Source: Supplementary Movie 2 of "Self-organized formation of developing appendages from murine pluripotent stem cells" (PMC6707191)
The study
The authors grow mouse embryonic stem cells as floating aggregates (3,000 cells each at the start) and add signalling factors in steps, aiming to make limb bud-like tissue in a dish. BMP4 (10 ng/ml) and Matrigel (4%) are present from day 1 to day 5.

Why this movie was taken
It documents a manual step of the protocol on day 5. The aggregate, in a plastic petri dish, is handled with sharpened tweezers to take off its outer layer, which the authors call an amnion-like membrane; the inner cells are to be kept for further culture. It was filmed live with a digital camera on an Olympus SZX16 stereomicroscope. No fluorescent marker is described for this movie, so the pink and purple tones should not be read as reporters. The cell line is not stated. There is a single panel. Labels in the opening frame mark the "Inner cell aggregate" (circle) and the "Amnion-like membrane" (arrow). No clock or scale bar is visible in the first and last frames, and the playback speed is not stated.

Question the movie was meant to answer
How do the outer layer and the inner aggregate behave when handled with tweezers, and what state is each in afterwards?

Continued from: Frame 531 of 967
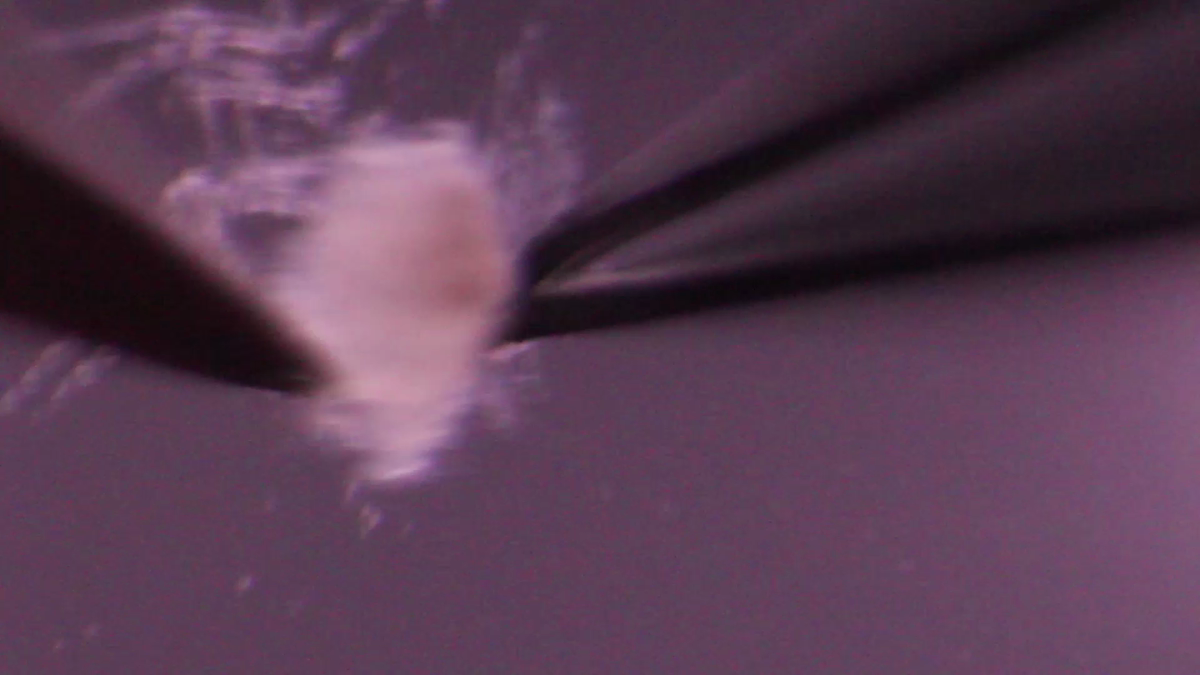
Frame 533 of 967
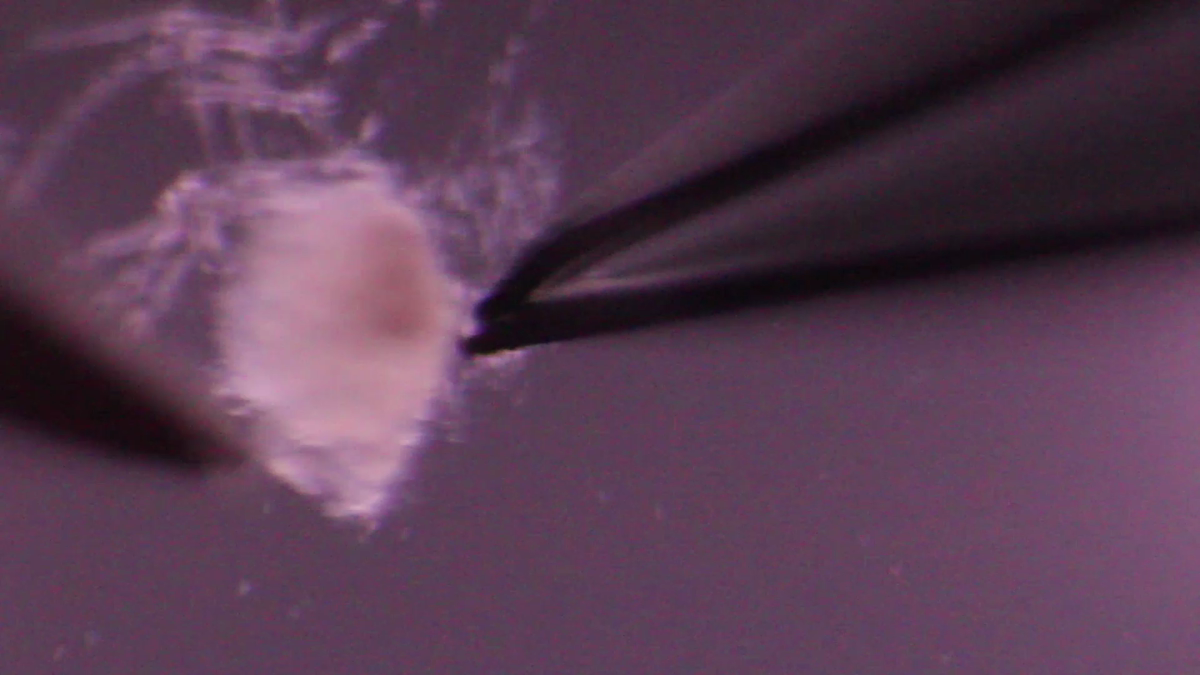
The aggregate widens and slides as one piece when one tip backs away from its lower flank, so the squeeze has not cut the inner mass or stripped the leftover envelope. The dense region travels with the body, still compact and facing the tip that remains, so this is mostly bodily displacement with little extra turning. Some of the added width is flank that the tip had been hiding. Any real rounding over just two frames would be passive elastic recoil, probably of cell-cell junctions and cortical actomyosin, not cells rearranging.

The skirt opens from a narrow tail into a broader, ragged cone continuous with the core, so its taper was at least partly imposed by the grip and adhesion at the lower pole persists.

The ladder-like strands and loop barely move as the tissue slides beside them, strengthening the reading of dish marks. The granular patch also moves much less than the core, so it is probably not attached to it.

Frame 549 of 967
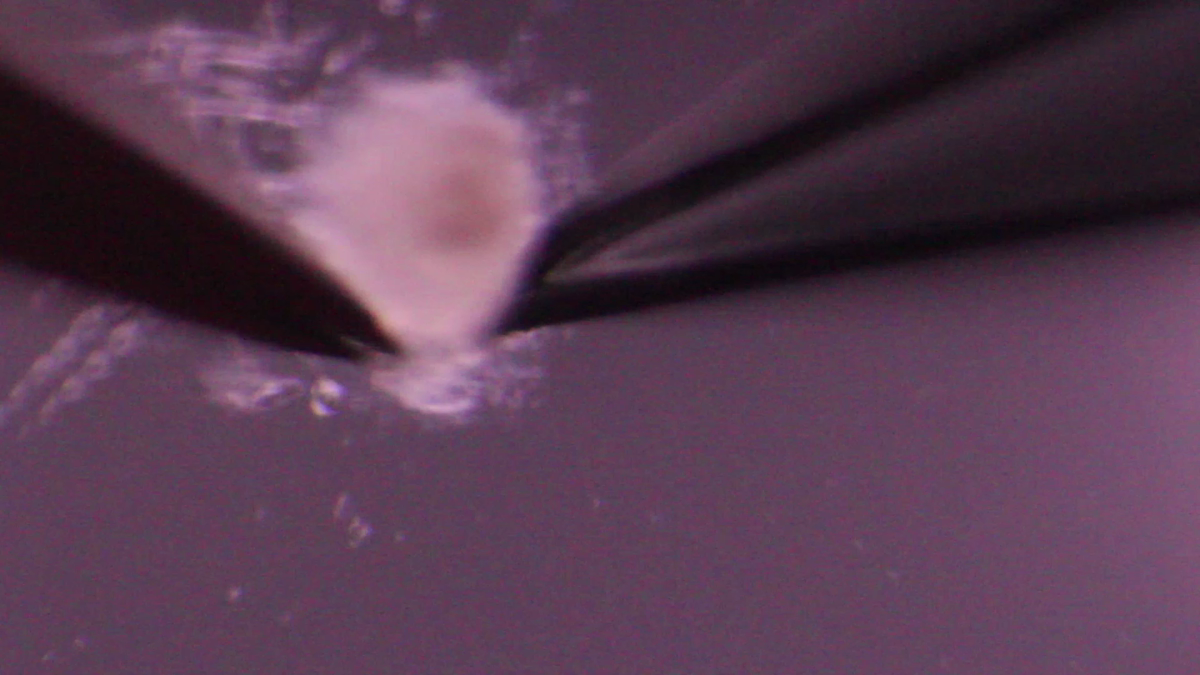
The inner mass slides upward out of the closing grip while its ragged skirt is held back, so the pull now falls on the lower-pole attachment. One tip advances along the lower flank until it almost meets the other, and the body tapers to a narrow neck between them. The dense region rises with the body and stays compact, so the core is mostly displaced and passively reshaped, its cell-cell adhesion probably keeping it whole.

Below the neck the skirt shortens and bunches into a crumpled tuft, as a loose sheet would when scraped toward its attachment. The tips hide much of the neck, but tuft and core still look continuous, so separation cannot be claimed; the pinch may also include some inner cells. The bright bead and scraps beside the tuft may be shed membrane or matrix, or dish residue uncovered as tissue moved off it.

The core's far side looks smooth, though softened focus could hide leftover membrane.

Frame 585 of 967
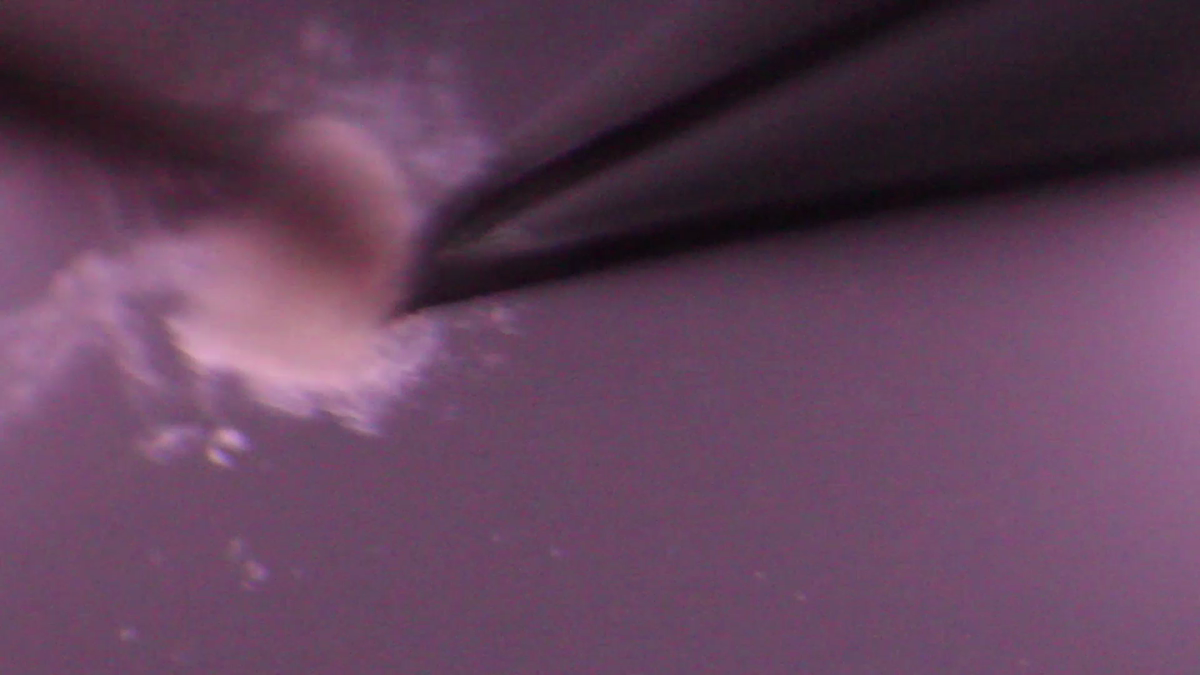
The lower-pole envelope survives the pinch still attached, so its adhesion to the inner mass has not yet given way. When one tip backs off, the neck widens again and the tuft below shows as crumpled, translucent tissue under an opaque body. It is therefore probably mostly thin membrane, which weakens my suggestion that inner cells were caught in it.

The tip then returns and dents the flank just above the tuft while the other slides down across it, drawing the tissue between them into an oblique, narrowed waist. With that second tip lifted over the upper pole, the lower end is broad and opaque again, edged by a shaggy fringe. The inner cells thus stay cohesive through another squeeze; any true rounding would be passive recoil, though much is tissue being uncovered. The lifted tip darkens the upper pole, so the dense region cannot be followed.

The bead keeps its spacing from the dish specks, so it is probably lying on the dish, unattached. The curved strands newly exposed beside the flank could be loosened membrane or dish marks.

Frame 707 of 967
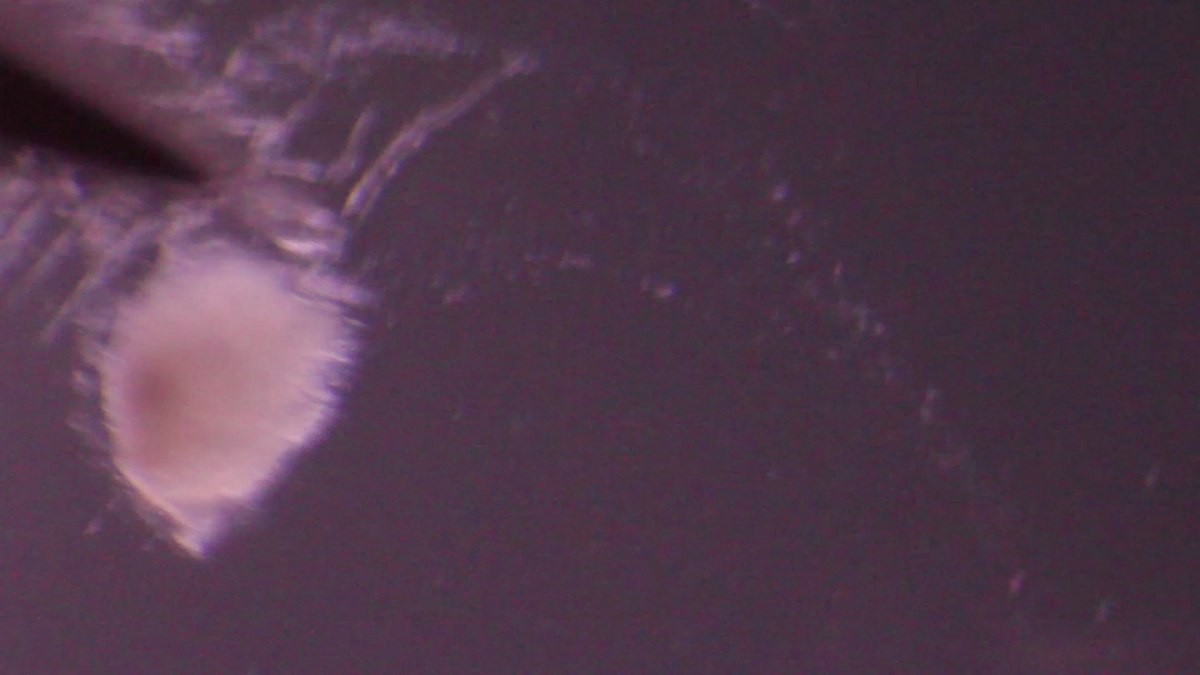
The tweezers now strip a smaller remnant of envelope from the shoulder of the inner mass, and the inner cells again come through whole. One tip repeatedly pushes on the upper pole while the other works at the shoulder. Under these pushes the core turns, and its dense region, still a single patch, swings from near the centre to one flank.

A faint, creased veil joins the core to the gripping tip until that tip is pulled away; a pale wisp then leaves with it and trails across the dish. This fits remaining membrane, probably with matrix, whose own cohesion again outlasts its bond to the core. The wisp is much smaller than the sheet removed earlier. The lattice of strands left beside the core stays in place once the tip has gone, so most of it is probably dish scratches, not membrane.

Stripping is still incomplete: a serrated fringe lines one flank and the lower pole tapers to a ragged tag, probably leftover membrane or matrix. The new trail of specks follows the path along which the wisp was dragged, so it could be residue or a scratch and need not be shed cells.

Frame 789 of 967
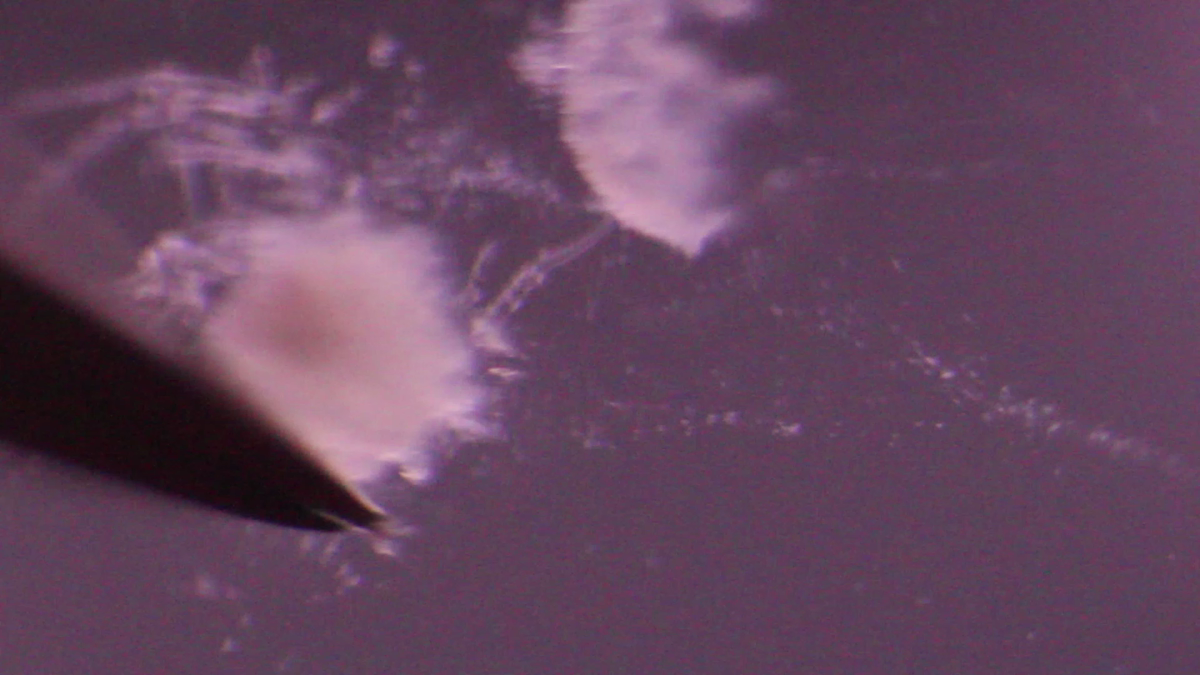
The peeled envelope is now back beside the inner mass, so the two products of the separation can be compared: a rounded core with its dense region, and a pale, crumpled piece with no such region. The piece slides in from beyond the edge of view within a few frames, just before a tip sweeps back across the core, so the tweezers probably set it down. It is far larger than the wisp removed last, so it is probably mainly the sheet pulled off earlier. After a short settling it drifts only slightly among the dish marks, stays folded and does not disperse, as expected if junctions and matrix still hold it together. Its opacity could be folding, but some inner cells may have come along.

Left untouched at first, the core keeps its pointed lower pole, so that taper was not simply imposed by the grip. A tip then reaches this pole and the core turns: the dense region moves toward the centre and a blunt, scalloped margin replaces the point. The tag may have been removed or rotated away. A ragged fringe and a crumpled tuft on the flank show that cleaning is probably unfinished.

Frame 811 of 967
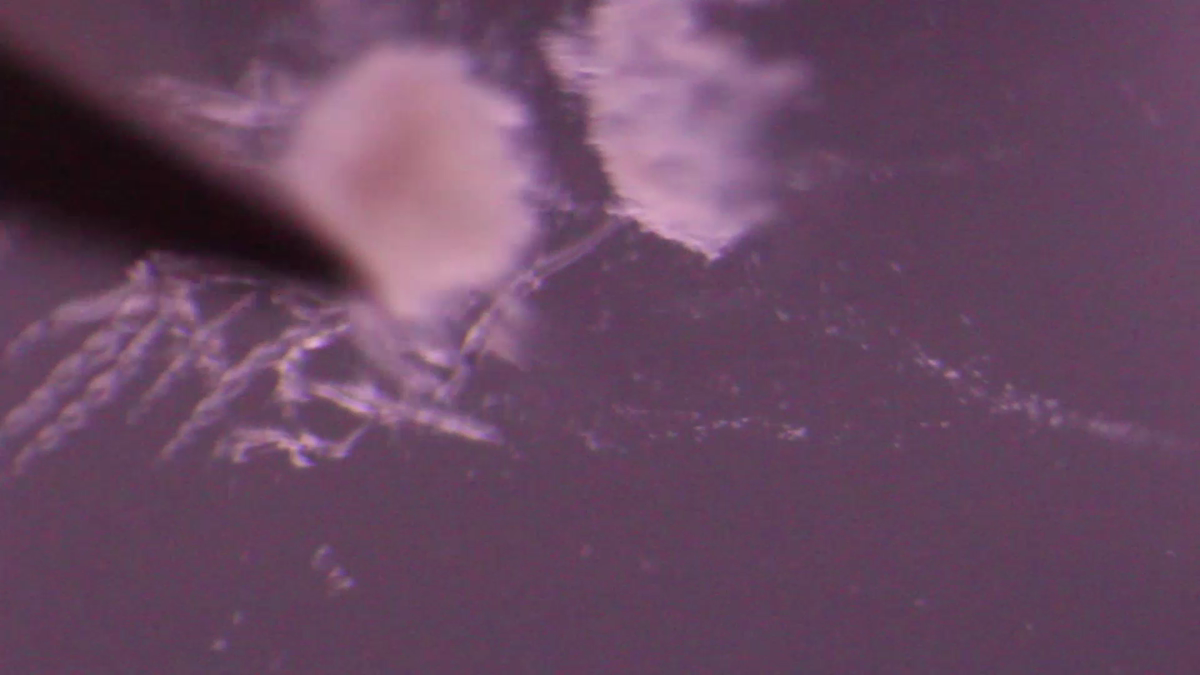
The inner mass now moves as a free, coherent body, rolling and sliding over the dish under a single tip without tearing or shedding visible clumps. A first push turns it so that the dense region comes nearer its centre. When the tip is lifted away, the core largely stays where it was left and keeps its round outline, so no strong tether seems to pull it back. The returning tip then shoves it toward the peeled piece. Holding its shape without the envelope suggests that adhesion among the inner cells is enough to keep them together.

The crumpled tuft I placed on its flank was probably not attached: it stays among the dish strands as the core leaves, as does much of the lower fringe. A faint veil still trails near the tip, possibly residual membrane or matrix, and softened focus hides the core's surface. A small pale scrap briefly clings to the tip. The peeled piece stays folded and intact.

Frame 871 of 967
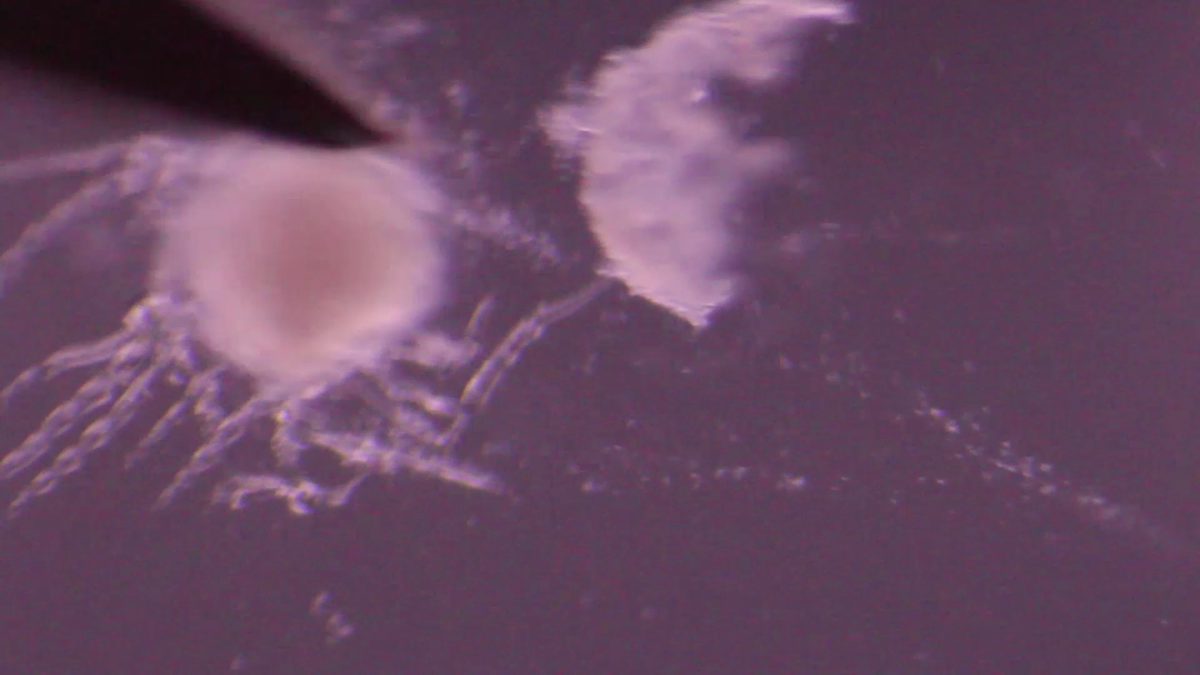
The inner mass keeps behaving as one free, cohesive body, and without its envelope it holds a nearly circular outline while being rolled and shoved. Each time the tip withdraws, it slips back: by about two-fifths of its own diameter after the first push and by about a sixth after the second. Both slips are over within roughly ten to twenty frames, after which it rests. Passive settling, sticking to the tool or a weak remnant of membrane could cause this; since the second slip is small, a strong elastic tether is unlikely. A final press on the upper pole then drives it away from the peeled piece. Its dense region ends near the centre inside a paler rim. Because this patch has turned with the core all along, it has probably rolled to face the viewer.

A streaky fringe borders one flank after release but is inconspicuous at the end; it may have rolled out of view or been lost in soft focus. The strands fanning around the core stay with the dish, so they are not cellular outgrowths.

The peeled piece, now seen more fully as the dish shifts, is a ragged, hooked crescent, consistent with a folded, curved sheet.

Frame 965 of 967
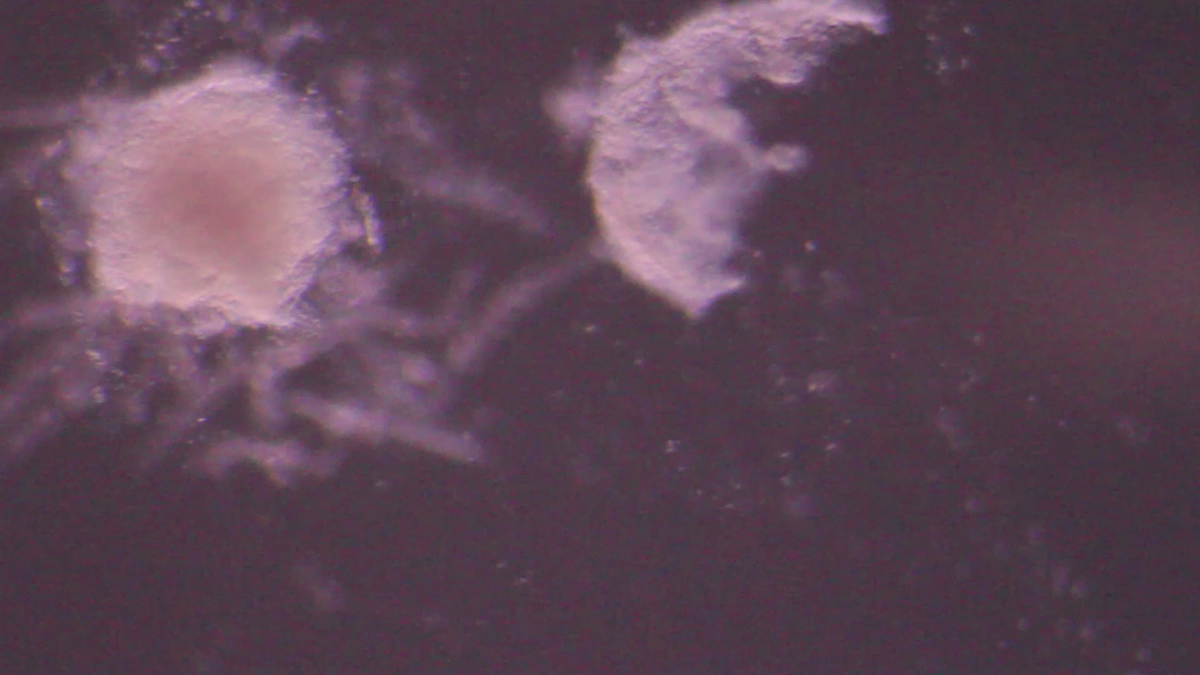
With the tweezers gone, both tissues hold their forms unaided. The inner mass moves about a fifth of its diameter farther from the peeled piece as the tool leaves, then settles; it neither springs back nor falls apart, so adhesion among its cells probably suffices to hold it together. It now covers roughly a fifth less area than the intact aggregate did, as expected if an envelope was removed, although tilt and soft edges also affect that figure. It is still nearly round, its long and short axes differing by only a few per cent. Its dense region stays central, with that side still turned toward or directly away from the viewer.

As focus moves from the dish onto the tissue, the surface proves granular, with a scalloped, notched lower margin and a thin upper fold. This roughness could be inner cells exposed by peeling, or leftover membrane and matrix, so complete removal cannot be claimed. The blurred strands lie at another depth, again fitting dish marks.

The outer piece remains a creased crescent without a dense core; its retained curve suggests junctions and matrix still binding a sheet. The procedure thus yields a cohesive inner aggregate and a separate envelope fragment, though viability and cell identity remain untested.

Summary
At day 5 this mouse stem cell aggregate behaves as a cohesive inner mass wrapped in a thinner, pliable layer. No clock is visible, so times are frame numbers. At frame 1 it is whole, with no cleft visible between layer and core. By frame 201 tweezers stretch the outer layer into a wrinkled veil while the denser tissue stays joined. Between about frames 261 and 411 the layer lifts as a sheet and the core rolls beneath it. The decisive step comes at frames 459 to 475: with one tip at the shoulder of the core, the other pulls the flap away as one coherent sheet. A ragged skirt stays attached at the lower pole through squeezing at frames 531 to 585, and a smaller wisp is stripped from the shoulder around frames 693 to 701. The peeled piece is brought back beside the core at about frame 741. The core then rolls as one body, and both pieces hold their form at frame 965. Lateral junctions and matrix probably hold the sheet together more strongly than anything binds it to the core. This would suit an amnion-like layer, since the embryo-facing amniotic ectoderm does not stick to the ectoderm beneath it (PMC9574641). The rapid shape changes are imposed by the tools, not cell rearrangement.

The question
The movie answers this partly. Mechanically, the outer layer wrinkles, stretches, peels and comes off as a sheet (frames 201 to 475), ending as a creased, crescent-shaped piece without a dense region (frame 965). The inner aggregate deforms, turns and stays in one piece through repeated squeezing (frames 531 to 811). It ends nearly round, with a granular, slightly notched surface and roughly a fifth less projected area than the intact aggregate (13 to 23 per cent, depending on where the edge is drawn). The departure of the main sheet is seen directly, but earlier loosening under the tools is hidden. Frame 965 cannot show whether all membrane was removed or whether some inner cells left with it. Viability, cell identity and later growth are not tested.

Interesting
First, the dense region reaches the edge in some views (frames 201, 531, 707) and the centre in others (frame 965), turning with the core, so it is probably an eccentric structure and not just a thicker middle. Supplementary Movie 1 supports this: another aggregate develops an off-centre dark region in its core, on the side where the Wnt-responsive 7Tcf::Cherry signal is weakest. Whether the two are the same structure is a guess. It could be packed cells, dying cells or a patterned domain; I am fairly sure it is eccentric, unsure of its nature. Staining sections for cleaved caspase-3, hypoxia and lineage markers, with the reporter, would test this.

Second, the peeled piece stays curved without its core. This could reflect built-in epithelial tension, stiff matrix or mere folding. My confidence is low; myosin inhibition, calcium removal and matrix digestion, each with shape tracking, could separate these.

Third, the upper envelope comes away as a sheet while the lower pole stays attached, suggesting patchy contact. In Supplementary Movie 1, translucent spaces of uneven width open between layer and core before any handling, so the layer may be largely detached already and bound only at some sites. My confidence is moderate, since grip placement also matters and that is a different aggregate. Laminin and E-cadherin imaging in intact aggregates, with peeling forces measured at several sites, would test it.

